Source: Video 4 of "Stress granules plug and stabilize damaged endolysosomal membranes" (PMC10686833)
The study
The authors damage the membranes of endolysosomes in human macrophages and other cells, and test whether stress granules (protein-RNA condensates without a membrane) have a role in the response.

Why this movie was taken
It is one of several zoom-ins (Videos 3-7) cropped from two wider live-cell movies (Videos 1 and 2) to look closely at the two markers. The cells are human iPS cell-derived macrophages treated with 1 mM LLOMe, a compound that damages lysosomal membranes. Magenta is G3BP1-GFP, a stress granule protein. Green is GAL-3-RFP (galectin-3), a cytosolic lectin that binds lysosomal glycans exposed only when the membrane is damaged. There is one panel. The white arrowhead was added by the authors. The wider movies are superresolution z-stack maximum projections, one frame every 20 s; the zoom-ins presumably keep this, but it is not stated for this file. No clock is printed, and the time since LLOMe addition at the first frame is not given. Scale bar 2 µm.

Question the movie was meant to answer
How are the G3BP1 and GAL-3 signals arranged relative to each other, and how does each change over time after LLOMe?

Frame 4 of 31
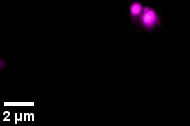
These macrophages keep acid and hydrolases sealed inside endolysosomes, whose lumenal face carries a dense coat of glycans. LLOMe enters these compartments, where, from other work, cathepsin C converts it into polymers that breach the membrane (PMC12871838). Galectin-3 then reaches the exposed glycans from the cytosol, so a GAL-3 spot marks an organelle open enough to admit protein; smaller lesions can go unmarked, and ESCRT and lipid-transfer pathways may reseal them. G3BP1 is normally dispersed in the cytoplasm, but binds mRNA released from stalled translation and condenses with it into stress granules. The experiment asks whether these condensates form at damaged organelles and influence their fate.

Here the stress response is already under way: three G3BP1 granules touch one another at the start, and by frame 4 the smallest is no longer separate, leaving two bodies about 0.8 and 1 µm across. It may have fused with a neighbour or slipped behind it. A dimmer fourth granule moves out of the crop. No GAL-3 accumulation is evident, so no organelle in this crop is detectably open to the lectin, although the wider recording already shows a GAL-3 spot elsewhere in this cell. The endolysosomes themselves are unlabelled, so the granules could sit on lightly damaged ones or lie free in the cytosol. The dark surroundings are still cytoplasm, probably with dispersed protein below the display threshold.

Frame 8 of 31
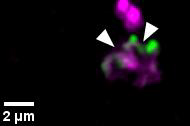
Endolysosomes in this crop have now opened wide enough to admit galectin-3, and G3BP1 is condensing right around them. Two compact GAL-3 spots, about 0.6 and 0.8 µm across, appear within one 20 s interval, alongside a faint G3BP1 patch roughly 1.5 µm away. One frame later G3BP1 spans nearly 4 µm as an irregular mesh abutting both spots, and weaker GAL-3 traces curved rims within it, probably membranes of further broken organelles; the dark gaps may be their unlabelled lumens.

The older granules stay compact, free of GAL-3 and no dimmer, so the new condensate probably nucleated locally from dispersed G3BP1, perhaps triggered by leaking acid or newly released mRNA. Its ragged outline, unlike the rounded older granules, suggests it is wetting membrane surfaces. No marked organelle approaches from the surrounding cytoplasm. The two spots carry GAL-3 without detectable G3BP1, but the G3BP1 patch already overlaps faint GAL-3 in the less tightly thresholded wider recording. G3BP1 and lectin therefore arrive at that patch within the same interval, and no site here shows G3BP1 clearly first.

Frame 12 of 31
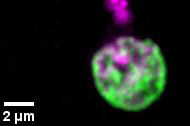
Galectin-3 now outlines one large broken compartment about 5 µm across, so the "cluster of organelles" I suggested earlier was more likely a single swollen endolysosome, though tightly packed ones remain possible. GAL-3 lines the flanks first, from the side carrying the two initial spots, then closes around the far side within about two frame intervals and keeps brightening, while the spots lose their prominence in the rim. Free galectin would cross 5 µm within seconds, so this slow front suggests a localized breach, with dense glycans capturing the lectin near its entry; an imaging plane off the far side could delay it too.

G3BP1 climbs in parallel, roughly tripling on this organelle between frames 8 and 12, while its mesh extends from the side labelled first across most of the outline. G3BP1 may therefore have entered through the breach rather than only wetting the outside, but a maximum projection cannot separate lumen from surface. One dense G3BP1 focus persists near the first-labelled side and enlarges from about 1 to 1.5 µm, while the rest interweaves with GAL-3. The notches there become shallower without clear enlargement of the compartment, so the damaged organelle holds together; whether G3BP1 helps is untested here.

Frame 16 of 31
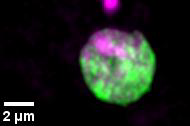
The large broken endolysosome is now GAL-3-coated nearly throughout, with G3BP1 densest at the pole where its focus already lay. GAL-3 seems to fill the dark gaps and the G3BP1 mesh to leave the opposite pole within one interval (12-13). But in that same interval the wider recording shows nuclear G3BP1 falling by more than half and another organelle about 12 µm away appearing already loaded with GAL-3, so the focal level probably shifted. How suddenly either marker redistributed cannot be read from this step.

From frame 13 total GAL-3 stays level, as if most reachable glycans are occupied. G3BP1 forms a dense patch with a smaller GAL-3-overlapping focus beside it, together about 2.5 µm long, while dimmer G3BP1 remains over the GAL-3-rich part. Its brightening after frame 13 is partly shared with free granules, so it is not all recruitment. The patch lies behind the stretch between the two arrowheads, where the GAL-3 rim is about half as bright as on the far side. That fits a membrane gap occupied by condensate, possibly a plug, but sparse glycans there would look similar. One notch persists, and the compartment stays near 5 µm, without collapse or clear swelling. The neighbouring free granules remain two touching bodies, one of which leaves the crop, and stay GAL-3-negative.

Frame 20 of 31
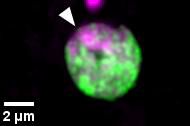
The broken endolysosome has settled into a steady arrangement: G3BP1 condensate is densest at one pole and galectin-3 coats the rest. Dimmer, fairly even G3BP1 also covers the GAL-3-rich part, at roughly two thirds of its mean level around the condensate pole. The isolated GAL-3 spots earlier gave almost no G3BP1 signal, so this is probably real protein on or inside the organelle rather than leakage between channels. The polar patch dims and recovers over these four intervals, but so does the G3BP1 across the organelle, while nuclear G3BP1 dips too; an imaging fluctuation explains this better than exchange at the pole. The patch keeps its place, and fainter G3BP1 still reaches the edge at the arrowhead, where the GAL-3 rim stays weak. A condensate merely passing in the cytosol would be unlikely to hold this position, so it is probably anchored to the damaged membrane or its contents. That remains compatible with a plug, though the projection cannot show a seal.

The brightest GAL-3 domains also keep their relative positions, as expected if multivalent galectin cross-links glycans into a slowly rearranging lattice. A small pocket poor in both markers persists beside the condensate. The organelle and the free granules drift together by about 1 µm, probably with the surrounding cytoplasm, while the organelle stays near 5 µm and keeps its notch. Damage is therefore neither visibly spreading nor reversing; bound GAL-3 could persist even after resealing.

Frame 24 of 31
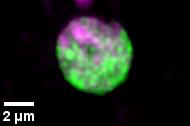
The broken endolysosome holds its two-domain arrangement while its smaller G3BP1 focus loses definition. The main condensate keeps its pole, but the focus beside it stretches into a streak over about two intervals and then fades into a zone mixed with GAL-3. Its G3BP1 may be dispersing or relaxing along the membrane or contents; modest rotation or a focus shift could contribute. The main patch changes little, and a separate G3BP1 spot becomes slightly more distinct at the organelle edge about 1.5 µm along the same flank, where GAL-3 is also weak. Condensate is therefore spread over a broad polar region, and is not dissolving as a whole.

GAL-3 keeps its brightest domains, and the pocket poor in both markers partly fills without closing. The remaining notch becomes shallower, with dim G3BP1 still along that edge and little GAL-3. This may reflect relaxation of the membrane contour, but does not demonstrate resealing. The organelle drifts by about 0.7 µm yet stays near 5 µm, so there is no visible collapse. The neighbouring free granules leave the crop, but in the wider recording they persist with little change in total signal, so granules beside a broken organelle are not dissolving either.

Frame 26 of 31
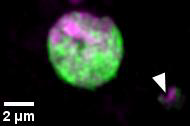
A second endolysosome has probably just broken, and G3BP1 is condensing at it from the start. About 3 µm from the edge of the large organelle, at the arrowhead, a G3BP1 focus roughly 1 µm long appears within one frame interval in a body about 1.8 µm across. GAL-3 looks patchy in this crop, but in the wider recording of the same frame weak GAL-3 already traces most of the body, with a notch beside the G3BP1 focus. Because the two markers arrive together at this sampling rate, their order is unresolved. The weak GAL-3 fits early entry or few exposed glycans, and the local G3BP1 supports nucleation at damage sites rather than a peculiarity of the first organelle. No marked organelle approaches this spot in the preceding frames of the wider recording, so lateral arrival is unlikely, although movement up from outside the imaged depth cannot be excluded.

The large organelle drifts about 0.7 µm but stays near 5 µm, with G3BP1 still at its pole. A G3BP1 tail again extends from that condensate, and a slight notch is visible, so the fading and relaxation I described were probably partly fluctuation or rotation.

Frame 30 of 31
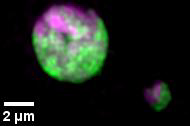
The second endolysosome is now repeating the first one's response: galectin-3 loads most of its membrane while G3BP1 holds one side. GAL-3 brightens by about 1.6-fold within two or three frame intervals of frame 26, mostly on the side away from the large organelle, then levels off. G3BP1 keeps about the same peak brightness but grows by about a third in total, as a dimmer patch develops beside the original streak on the facing side. Both markers were therefore present early and both increased, GAL-3 more steeply. Condensation beginning before most lectin has bound would suit a response to leakage rather than to galectin; in other work both calcium and acid leaking from lysosomes promote stress granules (PMC11649789). Neither is measured here. The body stays about 2 µm across, so it neither swells nor collapses visibly.

The large organelle keeps its polar condensate, GAL-3 coat and size. Its G3BP1 tail persists, so that zone is not steadily dissolving. Both organelles drift about 1 µm together, probably with the cytoplasm. Whether either has resealed remains unknown.

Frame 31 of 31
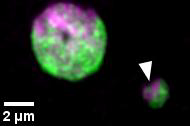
Both broken endolysosomes hold their two-sided arrangement over this last interval, with G3BP1 condensate on one side and galectin-3 over most of the rest. In the smaller organelle, the original G3BP1 streak and the second patch now form two lobes flanking a shallow groove at the arrowhead, with a little GAL-3 between them. The two-part shape was already present in the preceding frames, so this is not a new rupture; the second lobe has brightened toward the first, probably by further condensation or slight rotation. G3BP1 borders a stretch of edge where GAL-3 is weak, as on the large organelle. That fits condensate sitting at a membrane lesion, but locally sparse glycans remain possible.

The large organelle stays near 5 µm, and its marker-poor pocket beside the condensate is again distinct, so its partial filling earlier was not lasting. Neither organelle visibly collapses or loses GAL-3 by the end. Stabilization by G3BP1 is compatible with this, but testing it requires cells lacking stress granules.

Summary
Endolysosomes keep hydrolases and glycans sealed from the cytosol. LLOMe breaches them, galectin-3 binds the exposed glycans, and G3BP1 condenses with RNA into stress granules. The crop matches Video 2 frame for frame, so frames are 20 s apart; times count from the first frame, not from LLOMe addition.

At about 1 min (frame 4), compact G3BP1 granules exist without detectable GAL-3. By about 2 min 20 s (frame 8), GAL-3 spots and an irregular G3BP1 mesh appear within two frames. By about 3 min 40 s (frame 12), GAL-3 outlines one compartment about 5 µm wide, and G3BP1, roughly tripled since frame 8, interweaves with it. By 5 min (frame 16), GAL-3 covers most of it while G3BP1 is densest at one pole; a probable focal shift between frames 12 and 13 makes that change look more sudden than it can be shown to be. The arrangement fluctuates but lasts to 10 min (frame 31), without visible collapse or loss of GAL-3. At about 8 min 20 s (frame 26), a second body, about 2 µm wide, acquires G3BP1 and weak GAL-3 in place, then becomes GAL-3-rich on one side. Condensate at a membrane lesion is plausible, but neither lesion nor resealing is seen.

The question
Largely for arrangement and growth; not for order. G3BP1 condensate is densest on one side of each damaged organelle and GAL-3 covers most of the rest, with overlap between them (frames 16-31). On the large organelle, dimmer G3BP1 also lies over the GAL-3-rich part. The authors' arrowheads mark edges where G3BP1 is present and GAL-3 weak. Both markers rise together at first (frames 8-12 on the large organelle, 26-29 on the small one). GAL-3 then stays level, while G3BP1 on the large organelle creeps up by roughly a quarter (frames 17-31), with fluctuations shared by the rest of the cell. G3BP1 goes from mesh to polar patch on the large organelle, and from streak to two-lobed patch on the small one.

Order is unresolved: two initial GAL-3 spots lack G3BP1, but the first G3BP1 patch and the second organelle gain both markers within one interval. Projection cannot show whether G3BP1 plugs a hole, and only two organelles are seen.

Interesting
1. The condensate pole of the large organelle faces the older free granules (frames 12-20), and the small organelle's G3BP1 side faces the large organelle (frame 31). The free granules persist in the wider recording, so they are not visibly used up. Local G3BP1 or mRNA supply, or contact, might still bias where condensate forms. Confidence is low with two cases. Test by measuring pole orientation across many organelles, and by photoconverting free granules to follow transfer.

2. GAL-3 loads the large organelle from one side over several frames (8-12), much slower than free diffusion. Capture by dense glycans near a localized breach would explain this. Confidence is moderate, since focus also matters. Test with faster volumetric imaging, inert cytosolic tracers of different sizes and a glycan-binding-deficient galectin.

3. A pocket poor in both markers lies beside the condensate, partly fills, then reappears (frames 20-31). It could be an intact internal vesicle or undigested contents excluding both proteins. I am confident that it recurs but unsure what it is. Test with membrane and lumenal dyes, or correlative electron microscopy.

